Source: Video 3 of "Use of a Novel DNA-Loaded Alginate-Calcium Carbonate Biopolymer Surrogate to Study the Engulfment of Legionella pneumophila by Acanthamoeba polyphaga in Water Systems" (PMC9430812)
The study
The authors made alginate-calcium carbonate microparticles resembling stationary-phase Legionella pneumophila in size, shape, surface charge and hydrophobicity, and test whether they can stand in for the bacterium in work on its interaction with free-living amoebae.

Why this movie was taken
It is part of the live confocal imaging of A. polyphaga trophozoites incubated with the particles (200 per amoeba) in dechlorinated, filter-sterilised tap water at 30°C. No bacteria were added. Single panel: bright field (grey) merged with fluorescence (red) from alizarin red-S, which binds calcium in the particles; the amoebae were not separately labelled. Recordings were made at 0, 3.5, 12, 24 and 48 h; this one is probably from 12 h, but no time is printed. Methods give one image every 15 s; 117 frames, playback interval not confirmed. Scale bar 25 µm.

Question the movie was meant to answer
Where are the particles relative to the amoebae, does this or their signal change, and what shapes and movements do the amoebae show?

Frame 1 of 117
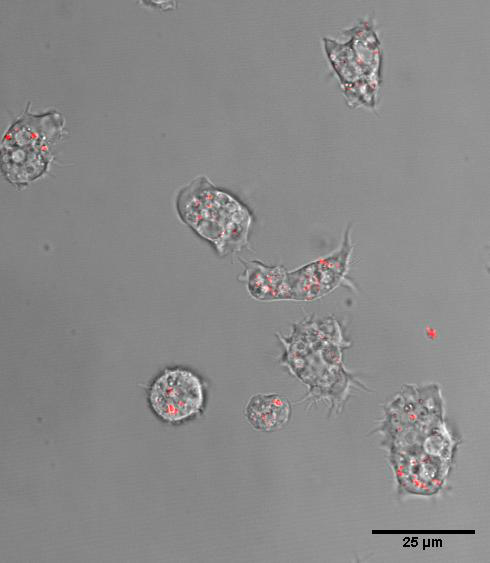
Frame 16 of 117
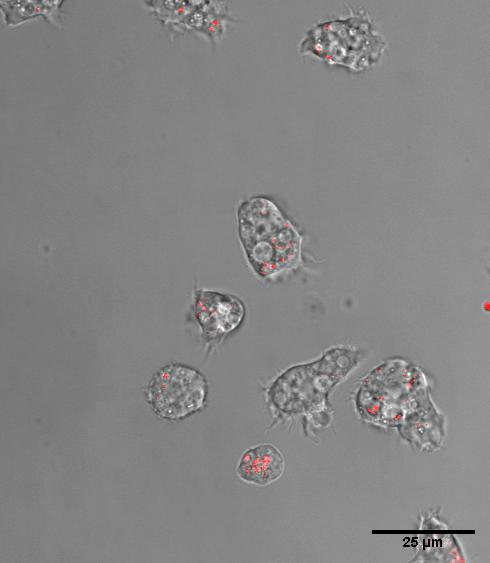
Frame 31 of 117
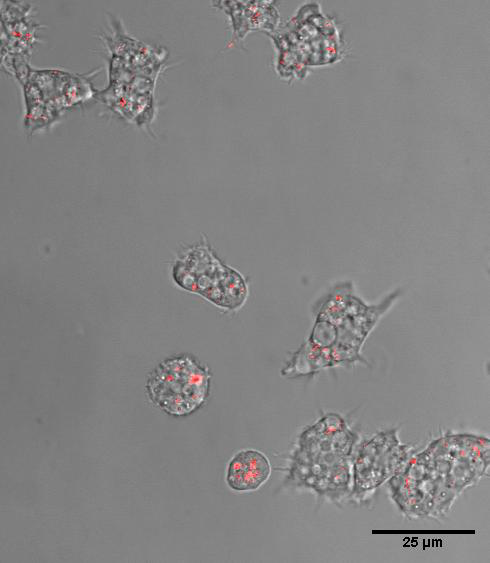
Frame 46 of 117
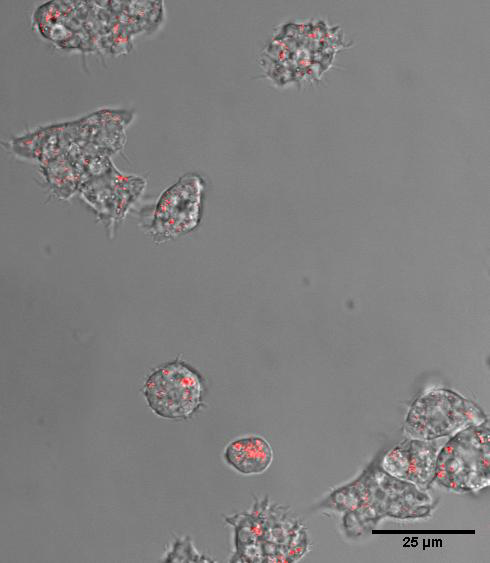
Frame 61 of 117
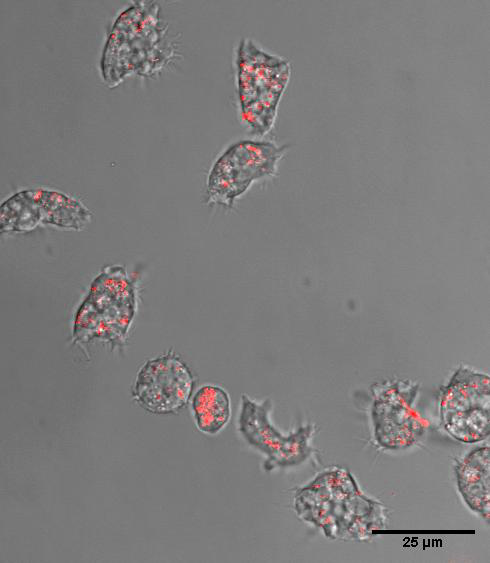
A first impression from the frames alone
Intracellular alizarin signal rises about eightfold across the population with almost no captures seen. Seen: earlier measurements put signal at 2-3% of amoeba area early, about 7% by frame 61 and about 22% at the end. The sheets show the rise in almost all cells, with few free particles to supply it. Established: dissolution should remove bound calcium, although released dye or Ca could relocate. Inference: possible causes are dye or Ca spreading through acidic vacuoles, probe or autofluorescence changed by light, focus drift through the cells, or changed display scaling. Bright field dims over the same period, and another recording from this study reportedly shows a stationary pile outside cells brightening too. An instrumental share is therefore likely, but the rise is large enough to undermine reading signal area as uptake.

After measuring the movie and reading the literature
Red signal grows because of recording, probably
Dye signal in almost every amoeba in view grows about seven- to ninefold in one movie with little visible feeding, but two of three other recordings also start low and climb and a supplementary picture of the same early moment already shows far more red, so filming and display are a likelier cause than feeding, though the mechanism is untested.

The tests that would settle the cause (raw fixed-gain z-stacks, an unscanned neighbouring field, particle-free amoebae filmed identically, a calcium-independent label) cannot be run from the published files. What follows separates what is seen from what is inferred.

Seen. Amoebae incubated with alizarin-stained particles, probably for 12 h, redden during one recording. Red cover of cell area rises from 2.8% to 24.5% and mean red 7.4-fold. At the last frame 8 of 9 segmented objects exceed three times the early median; over four late frames it is 25 of 26 detections, with repeats and merged cells. Only two cells were followed individually. Spots become both more numerous and brighter. Few free particles are visible, and the paper reports expulsion by this stage and falling intracellular DNA after 2 h, so uptake is a poor explanation.

Three observations point towards recording rather than feeding. Two of three other recordings, 3.5 h and 48 h, also start low and climb by red area. Two of two stationary particle piles at 48 h roughly double. Fig. S2, which I match by eye to frame 11 of this recording, shows plentiful red where the movie shows little: the movie's clipped display hid existing signal and inflates the fold change.

Several measurements go the other way. Cells are not synchronous: the small rounded cell doubles by frame 5, others stay flat until about frame 40, and the large rounded cell brightens late. Flicker is not shared. Background stays dark, in-cell texture barely changes, and free clumps, few and saturated, are not sevenfold brighter. In the 3.5 h movie mean cell red does not rise. The 0 h movie shows no trend, although it is shorter than the main movie's flat opening. Fig. S4 shows that 48 h piles can be lysed amoebae, so the brightening piles are not clean extracellular controls.

Inferred. I put a recording-linked cause, photochemical or optical, at about 70%; light-independent spread of dye or calcium in vacuoles at about 20%; uptake at about 7%. Related anthraquinones are photosensitisers, but I found no report of alizarin brightening in amoebae. The first reader's observation stands, and so does the warning that red area in this movie should not be read as uptake. None of the proposed mechanisms is established, and the claim covers this one field of view plus the partial repeats named above.

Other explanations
1. Dye or calcium spreading through acidic vacuoles, or dequenching on particle breakdown, independent of light: about 20%. For: more and merging spots, cell-confined signal, asynchronous cells, piles possibly being amoeba remains; the paper infers partial digestion. Against: other recordings start low.
2. Uptake of free particles: about 7%. For: free clumps drift past and some touch cells. Against: few free blobs per frame while 8 of 9 objects rise, including rounded cells; the paper reports expulsion by 12 h and falling intracellular DNA after 2 h.
3. One global gain or display step as sole cause: about 10% (inside the 38%). For: display ranges demonstrably differ. Against: S doubles by f5 while others are flat; clumps not 7x brighter. Saturation and clipping weaken both objections.
4. Focus drift as sole cause: about 10% (inside the 38%). For: edge blur. Against: texture nearly constant.
5. Light-grown autofluorescence: about 3%; no particle-free movie to test it.

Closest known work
PMC9430812 (source, opened): nearest; same cells, particles and recording; reports retention and expulsion, not the brightening or the figure/movie contrast mismatch. PMC6274764 (opened by keyword): alizarin-calcium emission changes with complex formation; osteogenic cultures, no illumination time series. PMC5517063 (opened by keyword): related anthraquinones make superoxide and singlet oxygen under light; yeast biofilm, different compounds, weak fluorescence, no brightening reported in the passages read. PMC9269393 (opened by keyword): particle development; no dye-stability data in the passages returned. PMC8309385 (abstract only): alizarin marks mineral in microspheres inconsistently. What is left as new is only the measured rise and its caution for reading red area as uptake; the seven searches found no report of it.

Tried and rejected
Common-mode flicker test repeated on f1-95 where tracking held: correlations -0.21 to 0.27, no evidence of shared instrument noise. Fit of gain plus black level to quantiles: uninterpretable with saturation and chroma subsampling. Free particles as brightness standard: too few and saturated. Entering cells as low-dose controls: not a valid test, as Fig. S2 shows a wider scanned field; the two objects at the top edge in f117 are among the dimmest (0.107, 0.045), but they are cut by the edge. More cells as the cause: rejected, signal per cell area rises.

